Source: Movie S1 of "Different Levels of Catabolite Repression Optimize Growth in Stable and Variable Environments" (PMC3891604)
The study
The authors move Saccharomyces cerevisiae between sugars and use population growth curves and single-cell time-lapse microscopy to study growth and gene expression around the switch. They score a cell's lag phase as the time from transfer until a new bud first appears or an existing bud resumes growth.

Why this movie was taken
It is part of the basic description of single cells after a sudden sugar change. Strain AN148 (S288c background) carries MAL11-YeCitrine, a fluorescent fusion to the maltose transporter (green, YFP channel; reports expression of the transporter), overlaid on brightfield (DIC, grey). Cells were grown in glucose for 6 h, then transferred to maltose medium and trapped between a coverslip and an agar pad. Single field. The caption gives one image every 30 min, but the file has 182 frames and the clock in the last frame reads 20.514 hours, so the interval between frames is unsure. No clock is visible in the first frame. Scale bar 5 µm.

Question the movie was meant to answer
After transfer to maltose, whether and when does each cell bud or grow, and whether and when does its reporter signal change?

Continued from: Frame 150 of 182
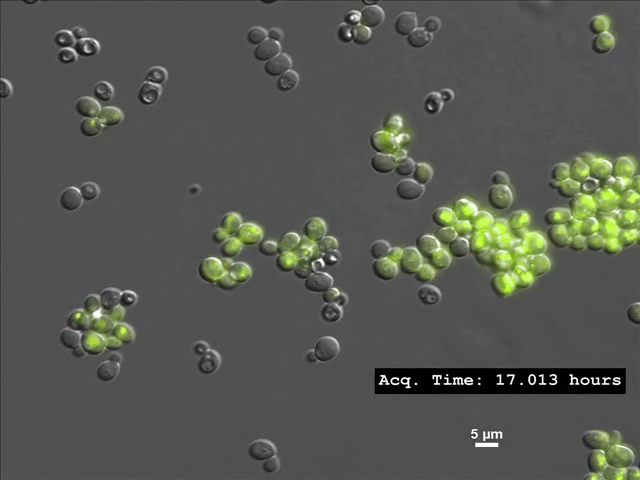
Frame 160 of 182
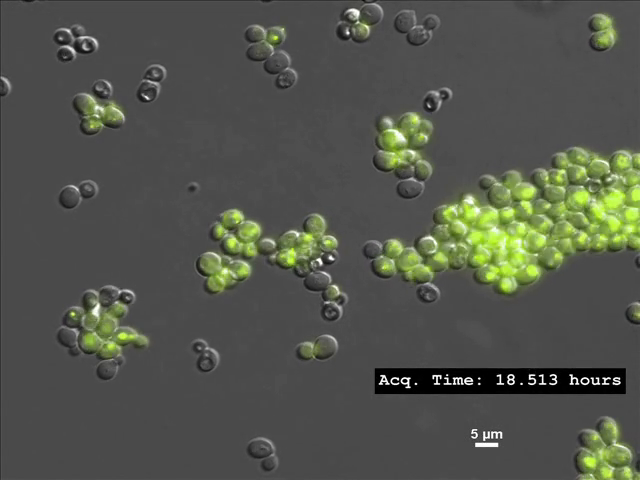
Cells that waited more than 16 h are still turning slow growth into MAL induction. In the lower-central pair, the resumed bud, already swelling while dark, gains a trace of Mal11-YeCitrine at 17.5 h and is clearly positive at 18.0 h. By 18.5 h it is over half its mother's diameter, and the mother shows a weaker signal that is strongest beside the neck. Arrest in mid-budding was therefore reversible, and the bud-first label fits polarised delivery of newly made transporter.

The upper chain repeats the pattern: the second bud that its dark mother started at 16.0 h is faint at 17.5 h and bright at 18.5 h, when the mother and her first daughter are only just becoming positive. That mother had been growing for about 7 h without visible reporter.

The budded cell above the right-hand cluster restarts differently: by 18.0 h it has a new labelled bud beside its unchanged older one, about 3 h after its signal appeared. That older "stalled bud" was therefore probably already a separate daughter.

Meanwhile, early escapers' descendants have merged the right-hand and far-right clusters into one colony, where overlapping cells exaggerate brightness. Several scattered groups, including the upper-left foursome, remain dark and unbudded anew. In the lower-left lineage, two non-budding descendants are dimming, so escape may not last in every cell.

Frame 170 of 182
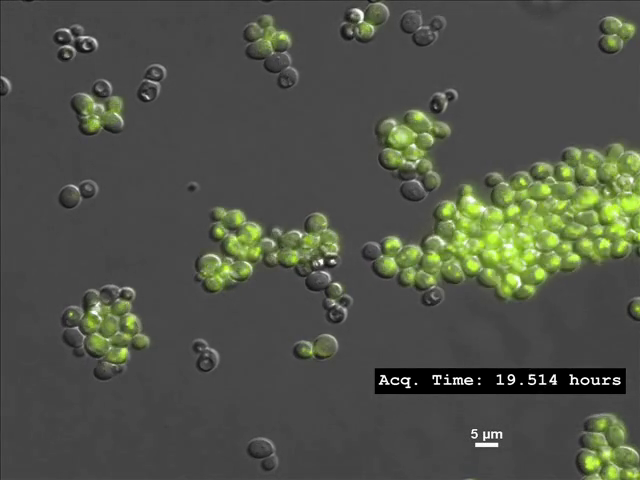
Growth by descent now outweighs new escapes, although first faint signals still appear. Between 18.5 and 19.5 h the isolated upper-right pair gains a third labelled cell, the upper-left trio adds small labelled cells, and the upper chain's induced mother and daughters brighten among new neighbours, while two older members below stay dark. At 19.5 h a trace of Mal11-YeCitrine appears in one member of the upper-left foursome and in the larger cell of the dark pair near the left edge, and the large cell of the top-edge group turns clearly positive. None of these three has budded.

In the lower-central pair, the bud enlarges little while the mother's weak signal spreads from the neck side and strengthens. Bud and mother may be separate cells inducing at slightly different times, or the mother may keep more of her new transporter now that the bud has filled.

Descendants of the early escapers pack the merged colony more tightly. In the lower-left lineage the first resumed daughter keeps dimming, with label left mainly in one spot, and still does not bud. Most of the foursome and several scattered pairs remain dark with unchanged buds. They may be long waiters or non-viable cells, and only later growth or a viability test would tell.

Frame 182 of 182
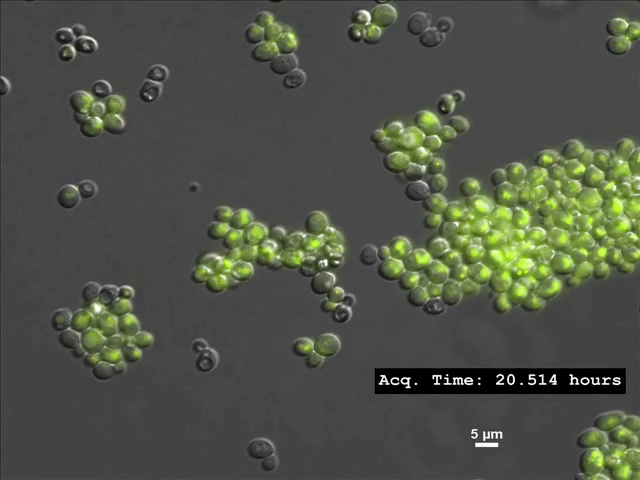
New escapes are still occurring after about 20 h. The traces at 19.5 h strengthen into clear but weak Mal11-YeCitrine in one member of the upper-left foursome and in the larger cell of the pair near the left edge, and the large oval cell in the chain below the central cluster turns faintly positive as it rounds up. The long-stalled budded cell just above the upper central group also gains a slight signal. None buds. They were probably waiting, not dead, though weak autofluorescence in the more granular cells is not excluded, and the foursome's other three stay essentially dark.

The lower-central pair gains a new cell at its junction by 20.0 h, larger by 20.5 h. A fresh bud there means that the original bud probably completed its cycle and separated, though either cell could be the new one's mother.

Escape is not always kept: two non-budding descendants in the lower-left lineage, once clearly labelled, are nearly dark by 20.5 h. They may have stopped making transporter while degrading what they had.

Growth pushes the merged colony outward until it touches the upper central group. Its lower brightness probably reflects less cell overlap or a focus change, not loss of transporter.

By budding, observed lags run from about 8 h to about 18 or 19 h, and past 20 h for cells still arrested, if the clock counts from transfer. Such spread in one medium fits internally triggered escape, amplified by inheritance. Several dark cells' fate remains unknown.

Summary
Glucose-grown yeast represses its MAL genes, and from other work it needs a transporter such as Mal11, maltase and a maltose-responsive activator to use maltose. Scarce transporter admits little inducer, so each cell must bootstrap. Here the cells stalled with buds at every size, with no visible growth from about 2 to 7.5 h on the clock. A first trace of Mal11-YeCitrine appeared in one cell at 6.0 h, and the first new bud at 8.0 h, in the far-right cluster. Escape then continued cell by cell: touching neighbours differed, and isolated cells induced as late as 14.5 and 19.5 h. Budding usually followed visible reporter by about 1 to 3 h, but three cells grew while dark and induced later. Daughters mostly kept the reporter, so early lineages dominated by descent and merged into a colony by about 18 h; two non-budding lower-left descendants lost most of theirs. New cells were still inducing at about 20 h, while several groups stayed dark and arrested to 20.5 h. The spread fits internal, probably chance-driven escape. Other work points to switching on respiration as an earlier bottleneck than leftover Mal protein (PMC6211830), but this movie measures neither uptake, respiration nor energy.

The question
Partly answered. Many cells do bud and induce, at very different times: visible induction runs from about 6 to 20 h, and first new or resumed bud growth from about 8 h to about 18 or 19 h, while some cells do neither. Frame 54 (7.0 h) shows the first positive cells without growth; frames 64 to 78 show the first budding; frame 88 shows buds on dark cells; frames 93 and 136 show unequal escape; frame 182 shows large positive lineages beside arrested cells. Three limits remain: half-hour sampling, an unconfirmed clock zero, and crowding that hides individual lags. The display hides weak fluorescence, so dark cells may hold reporter, and arrested cells may be waiting or dead.

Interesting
1. Three cells grew before visible reporter. The far-right cell budded at 10.5 and 13.5 h and became positive at about 15.5 h; the upper-chain cell regrew a stalled bud from about 10.5 h and started another at 16.0 h before signal at 17.5 to 18.5 h; the lower-central bud swelled from 16.5 h, signal at 17.5 h. The growth is fairly certain, its fuel is not. A slow phase before MAL induction occurs even in strains lacking the MAL genes (PMC6211830). Test: deeper YFP imaging, MAL deletions and respiration inhibitors.

2. In four mother-daughter pairs the smaller cell showed reporter first: by about 4 h in the unequal pair, about 1 h in the far-right group and about half an hour in the upper-chain and lower-central pairs. New transporter delivered into a growing bud could explain the short gaps, but not the unequal pair, whose daughter was not growing. In other work replicative age did not predict lag (PMC6211830), so youth itself is a weak explanation. Moderate confidence in the order, low in the cause. Test: neck-closure marker, bud-scar staining and induction time across many pairs.

3. Mal11-YeCitrine formed bright internal patches in many positive cells (frame 136), and the first resumed daughter of the lower-left cluster faded from overall label to a single spot and then almost nothing by 20.5 h without budding. Transporter may be in secretory vesicles, or sent to the vacuole for breakdown, which would limit uptake and could undo escape. The patches and fading are fairly certain, their identity unknown. Test: confocal imaging with FM4-64 and endocytosis mutants.

